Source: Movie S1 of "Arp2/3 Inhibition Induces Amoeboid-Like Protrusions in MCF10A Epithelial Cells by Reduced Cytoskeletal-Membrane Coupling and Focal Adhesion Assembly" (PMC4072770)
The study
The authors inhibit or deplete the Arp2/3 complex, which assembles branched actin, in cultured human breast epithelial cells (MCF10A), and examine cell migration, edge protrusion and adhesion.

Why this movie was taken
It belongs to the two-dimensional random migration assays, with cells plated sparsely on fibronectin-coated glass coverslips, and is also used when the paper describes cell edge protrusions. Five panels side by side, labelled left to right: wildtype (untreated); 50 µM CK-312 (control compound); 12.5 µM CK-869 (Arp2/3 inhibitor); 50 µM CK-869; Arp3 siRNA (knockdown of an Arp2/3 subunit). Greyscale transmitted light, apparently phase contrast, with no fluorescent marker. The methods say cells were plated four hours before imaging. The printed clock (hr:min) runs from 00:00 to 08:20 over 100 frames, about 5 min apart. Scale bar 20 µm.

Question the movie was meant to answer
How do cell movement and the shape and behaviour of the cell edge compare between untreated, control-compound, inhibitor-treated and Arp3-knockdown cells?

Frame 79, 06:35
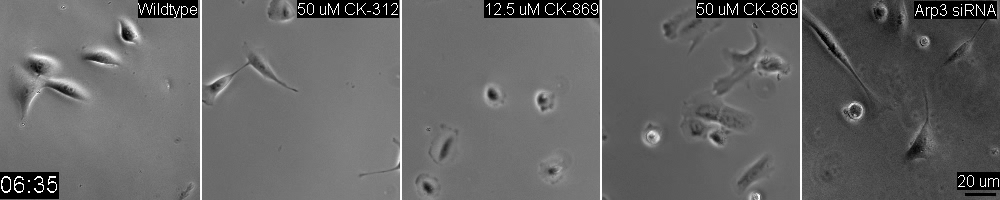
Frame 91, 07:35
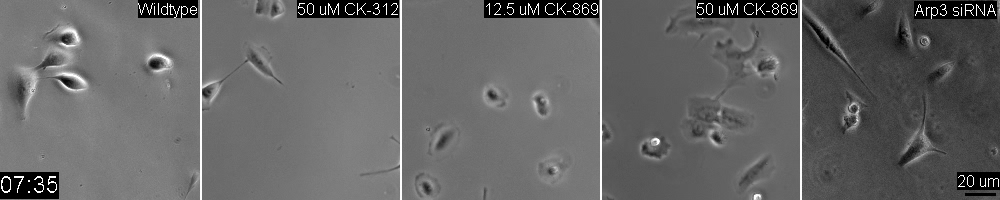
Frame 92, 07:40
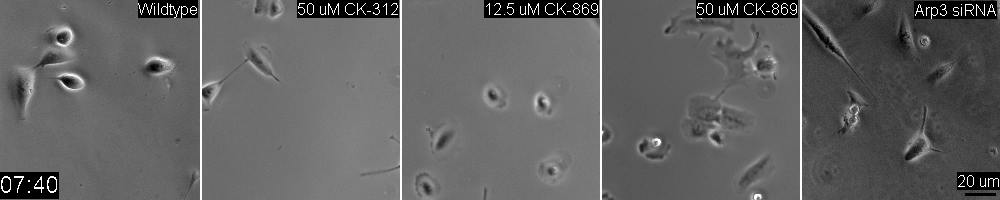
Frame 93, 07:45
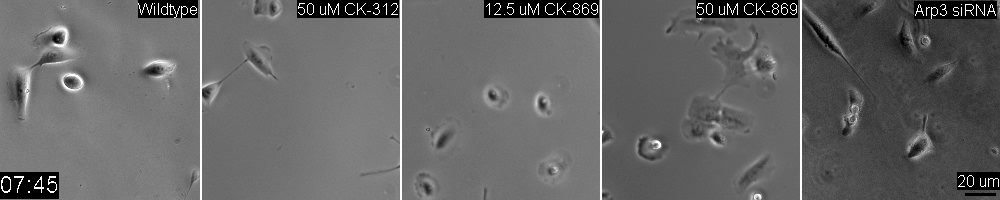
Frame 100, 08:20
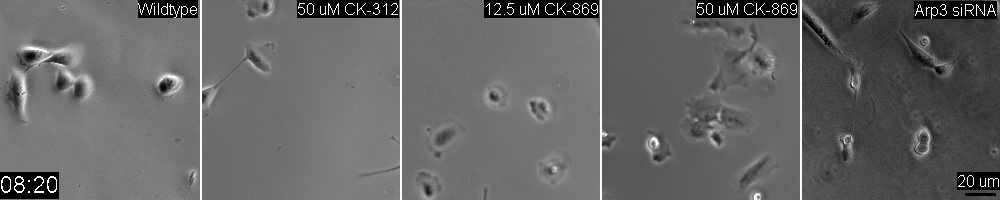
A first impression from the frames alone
Wildtype daughters respread as opposed smooth fans, while probable Arp3-depleted daughters become a thin, lumpy chain that springs apart. Seen: the wildtype cell furrows by 08:05 and by 08:15-08:20 both daughters carry broad fans facing away from each other. The Arp3-depleted pair is two refractile bodies by 07:05, respreads with ragged margins, stretches into a tapered chain and parts between 08:15 and 08:20. Inference: branched actin may let daughters rebuild area quickly and pull apart by crawling, whereas depleted daughters separate along one narrow axis under tension. There is only one pair of each, and chromosomes are not visible.

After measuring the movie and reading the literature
One slow, stringy division after Arp3 knockdown
In this movie one untreated cell's two daughters flattened within about 10 minutes of dividing, while one pair in the Arp3-knockdown panel stayed round for about half an hour and then stretched into a chain that parted; but this is one division against one, the untreated pair was filmed for only about 15 minutes afterwards, and the knockdown-panel cell was already lumpy, spindle-shaped and slow before it divided.

Both divisions are real, but the comparison is one cell against one. In the wildtype panel a cell rounds at about 07:45, furrows at 08:05 and by 08:15 is two flat, dark daughters with soft outer edges. In the Arp3 siRNA panel a round cell becomes two bodies at 07:05. These stay round and bright until about 07:30, put out ragged flat protrusions at 07:35, lengthen into a chain and are apart at 08:20. The chain's long axis grows from 26 to 61 µm while its width falls from about 16 to 13 µm.

What the claim needs and could not be given: more divisions, proof of knockdown in this cell, Arp3 rescue, a midbody or force marker, and a filmed wildtype separation. The cause is therefore untested.

Several results count against a simple reading. The siRNA pair does regain area, from 313 to 547 µm2, along one axis. The siRNA cell was slow before there were daughters: about 55 minutes from round to furrow, against 15-20 in the wildtype. Its lumps and narrow spindle shape were there long before mitosis, and daughters are described as respreading along retraction fibres into the mother's footprint (PMC7614879). The upper daughter touches a neighbour before the parting. The wildtype pair is filmed for only about 15 minutes after furrowing and never separates on film.

I tested whether the parting was a missing stretch of film. The panel correlation drops between the last two frames (0.646 against a median of 0.930), but the background and a long neighbour do not change. A gap is not demonstrated.

What remains is the early window: flattening by about 10 minutes against about 30, in one division each. Tension against crawling is not tested; daughters normally pull on their bridge (PMC9730121).

The passages of the source paper searched say nothing about division, and Figs. 2, 3 and 6 show none. CK-869 lengthens spreading time without significantly changing the initial rate, and siRNA cells rarely have stable lamellipodia, so a respreading defect would be an expected extension. The literature is mixed: no major cytokinesis failure with Arp3 siRNA in HeLa, delayed abscission with CK666, and, from an abstract, enhanced spreading after Arp3 deletion. The three other movies opened gave no usable division.

Verdict: events confirmed, contrast partly, cause unknown. The test is time from furrow to first flat protrusion in many marked divisions, matched for mother shape, with rescue.

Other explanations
1. Loss of branched actin delays and narrows daughter respreading (about 30%). For: Arp3 siRNA cells rarely have stable lamellipodia (Fig. 6B); 50 µM CK-869 lengthens time to maximum spread (Fig. 3D). Against: n = 1 vs 1; initial spreading rate in Fig. 3B not significantly different; the cell was slow before furrowing too; an abstract reports enhanced spreading after Arp3 deletion in fibroblasts (PMC7882613); only bulk knockdown (<30% of protein left) is documented.
2. Separation by tension along one axis instead of crawling, as an Arp2/3-specific effect (about 10%; overlaps rival 1). For: lengthening to 61 µm, then two shorter, rounder bodies. Against: daughters normally pull on the bridge (PMC9730121); wildtype separation not filmed; crawling or a neighbour's pull would look the same.
3. A sick or fragmenting cell (about 10%). For: granules, lumps, slow mitosis. Against: one round cell is followed into two similar bodies that respread. Two cells that had met is excluded by the same tracking.
4. A time gap at frames 99-100 making the parting look abrupt (about 10%). Against: checks. It would not affect the earlier frames.
The percentages overlap and do not sum to 100.

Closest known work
NEAREST OPENED: PMC7614879. Same: MCF10A, unlabelled movies, post-mitotic respreading area and timing, respreading along retraction fibres. Differs: Ras activation, which speeds respreading; no Arp2/3 passage was returned. What is left as new: a possible delay and narrowing of daughter respreading with Arp3 siRNA, seen once.
PMC2527559 (opened): Arp3 siRNA in HeLa; no major change in DNA content, cells rounder and smaller; no respreading time course in the passages read.
PMC10908825 (opened): CK666 after furrowing delays abscission in HeLa; concerns bridge cutting.
PMC6545563 (opened): CK666 removes centrosomal actin at mitotic exit in HeLa; cites Arp2/3 activation at the poles and respreading-driven division.
PMC9730121 (opened): review; daughters pull on the bridge while respreading; traction rupture possible.
Abstracts only: PMC7882613 (enhanced spreading after Arp3 deletion), PMC6796858, PMC10042869.

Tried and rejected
Dropped frames as the cause of the abrupt parting: suspected from the panel correlation of 0.646, not supported by regional checks. A sub-region drift estimate (-14.5 px at 99-100) was discarded because the region can include the moving lower daughter. The first wildtype segmentation cropped the cell and was discarded; the repeat merges a neighbour, so wildtype area is not used as evidence. siRNA outlines at frames 84-86 touch the neighbour's process and are not used. The tether between two cells under SMIFH2 in Movie S5 joins cells that met, not daughters, so it is no control.

